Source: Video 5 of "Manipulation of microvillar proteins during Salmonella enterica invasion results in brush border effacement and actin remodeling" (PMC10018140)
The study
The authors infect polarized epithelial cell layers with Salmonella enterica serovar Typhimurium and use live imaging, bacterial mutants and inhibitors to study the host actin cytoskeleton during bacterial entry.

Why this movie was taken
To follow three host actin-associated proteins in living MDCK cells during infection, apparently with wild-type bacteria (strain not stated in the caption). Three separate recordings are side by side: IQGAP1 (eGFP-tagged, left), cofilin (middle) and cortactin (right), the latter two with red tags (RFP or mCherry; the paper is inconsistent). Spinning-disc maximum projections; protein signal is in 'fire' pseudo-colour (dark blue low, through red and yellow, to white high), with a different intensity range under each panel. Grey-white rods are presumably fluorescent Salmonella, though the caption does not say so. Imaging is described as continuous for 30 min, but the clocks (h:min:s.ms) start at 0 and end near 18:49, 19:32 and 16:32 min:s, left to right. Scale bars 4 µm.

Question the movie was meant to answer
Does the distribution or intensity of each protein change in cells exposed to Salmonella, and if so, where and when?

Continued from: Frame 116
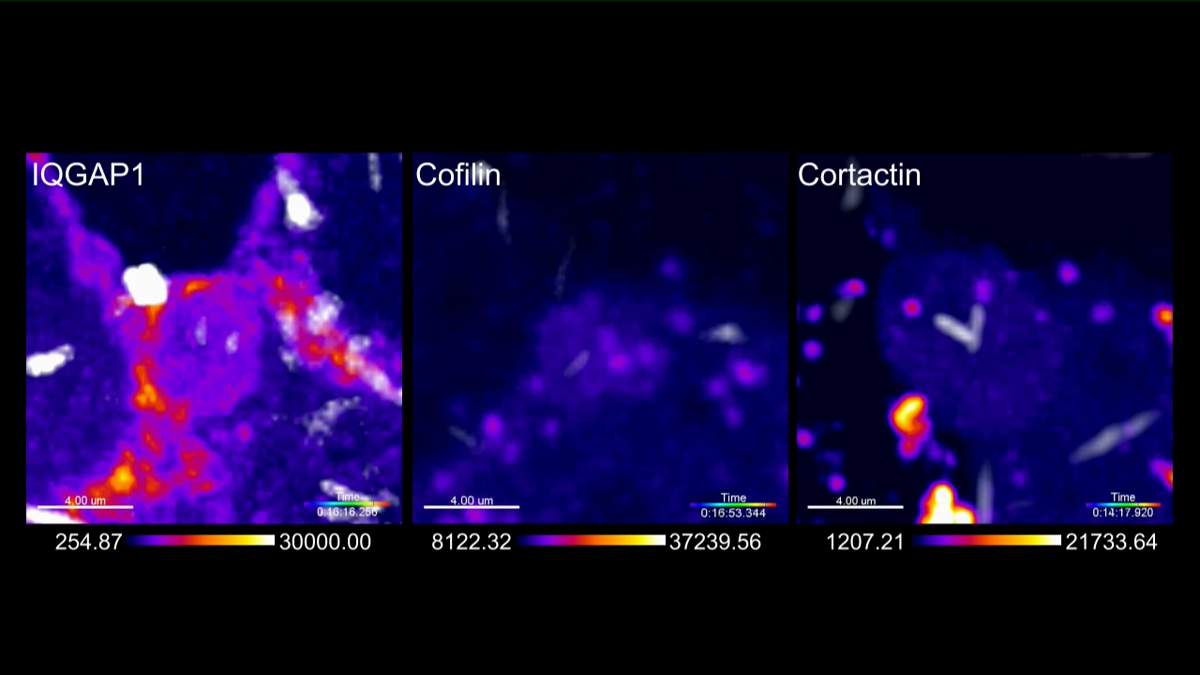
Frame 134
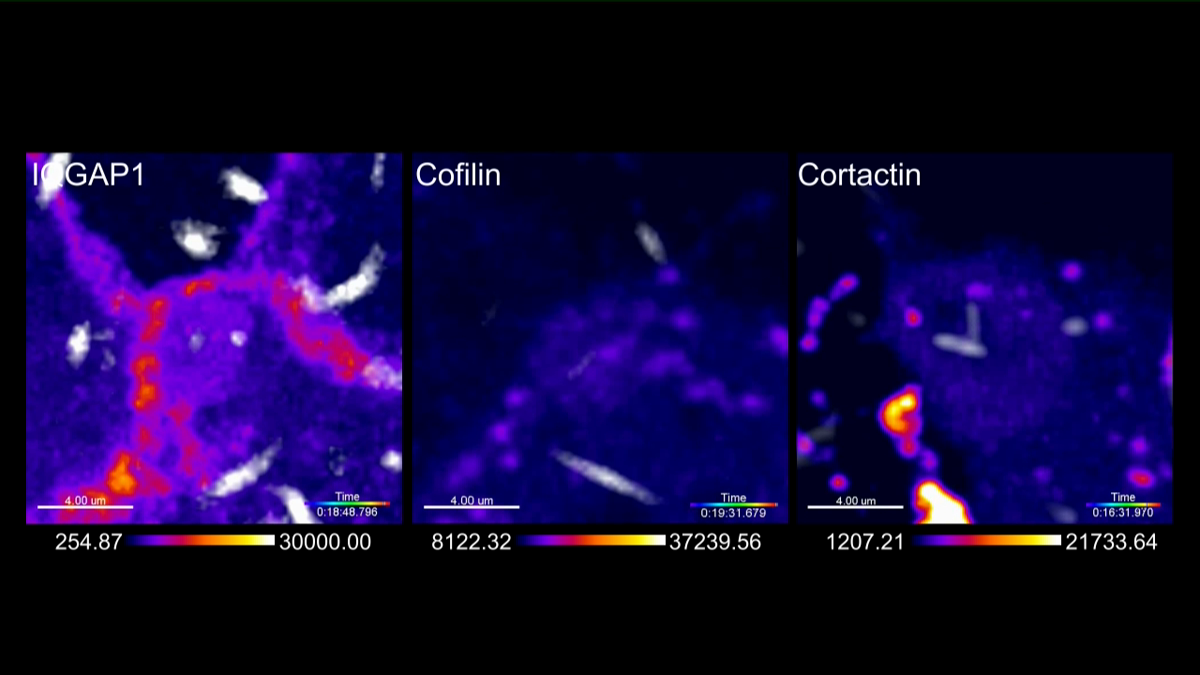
The cell has nearly finished dismantling the IQGAP1-bearing ruffle. It draws in steadily from just over 5 to about 4 µm, and its free edge blends into the cytoplasm by 18:49. The beaded junctional band and its extension across the top of the ruffle persist, so the junctional pool outlasts the infection-associated one. Both inner rods stay but end as compact dots, perhaps tilted upright; this would suit settling into the cell, but does not prove uptake.

The cofilin haze turns ragged and begins to dim again after 16:53. No renewed recruitment follows at the attached rod, whose own signal fades to background by 19:00, so its final position cannot be followed. This dimming was gradual and probably reflects bleaching of a stationary bacterium.

In the cortactin cell, the two rods stay in contact while their angle changes, so both are probably held at the surface or within a shared compartment. A small low-signal pocket appears beside them by 14:44 and widens to about 1.5 µm by 16:05. It may be a forming vacuole or merely a fold. The cortactin disc persists around both, faint but again brighter at its margin than at its centre.

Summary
Salmonella probably enters by injecting effectors that activate Rho GTPases and Arp2/3, so that the cell raises a ruffle around it (known from other work; actin and effectors are not imaged here). The cofilin cell shows nearly the whole cycle. Its attached rod has no cofilin halo at 0:00; a patch appears on one flank at 4:13, becomes a disc at 4:45, then a ring that spreads at about 1.5 µm per minute to 6.6 µm by 5:48. The disc peaks near 8 µm around 7:23, retracts steadily from 8:26 and is a faint haze by 14:15, with the rod still in place; the rod later dims out of view, probably by bleaching.

The IQGAP1 ruffle is already about 9 µm wide at 0:00. It remodels, contracts from about 9:00 and reaches 4 µm by 18:49. The cortactin cell raises a faint disc around its docked rod between 0:26 and 0:53; it reaches about 8 µm by 3:34 with a brighter margin, and persists to 16:32. Uptake cannot be confirmed in any panel.

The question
The movie answers this partly. Cofilin gives the clearest yes: it rises locally at the bacterium at 4:13, moves outward with the ruffle and largely disperses by 14:15. IQGAP1 is enriched around bacteria at 0:00, but its recruitment was missed. Its free rim loses about three-quarters of its excess over the cytoplasm by 18:49, against roughly 40–55% at junctions, so loss from the ruffle exceeds any shared bleaching. Cortactin also redistributes, weakly: the disc's margin is about 1.6 times the adjacent cytoplasm at 2:14 and about twice at 8:02. Much of that later contrast comes from dimming cytoplasm, and folded membrane could contribute. There is one recording per protein, with different intensity ranges, no volume marker and no uninfected control, so neither the order nor the strength of recruitment can be compared between proteins.

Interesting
First, cofilin and, more faintly, cortactin both form a spreading disc with a brighter edge. The cofilin disc starts beside its rod, which becomes central only as the ruffle spreads. The study's Lifeact movie shows actin discs erupting at docked wild-type bacteria in a similar way. This could be an outward-travelling wave of actin turnover, or simply thicker membrane at the edge. Imaging either protein with an F-actin probe and a volume marker, and inactive cofilin mutants, would separate these.

Second, the cofilin disc collapses within about ten minutes, whereas the cortactin disc stays near its full width for over twelve. Turnover may differ with the site or the bacterium, or expression of the tagged protein may alter it. With one event each this is a guess; two-colour imaging of both proteins in one ruffle would test it.

Third, in the cortactin cell a second rod creeps to the docked one, stays touching it, and a low-signal pocket appears beside them by 14:44. This could be cooperative entry into a shared vacuole. The contact is convincing, the vacuole a guess. Inside/outside staining, a membrane marker and co-infection with invasion-deficient bacteria would test it.

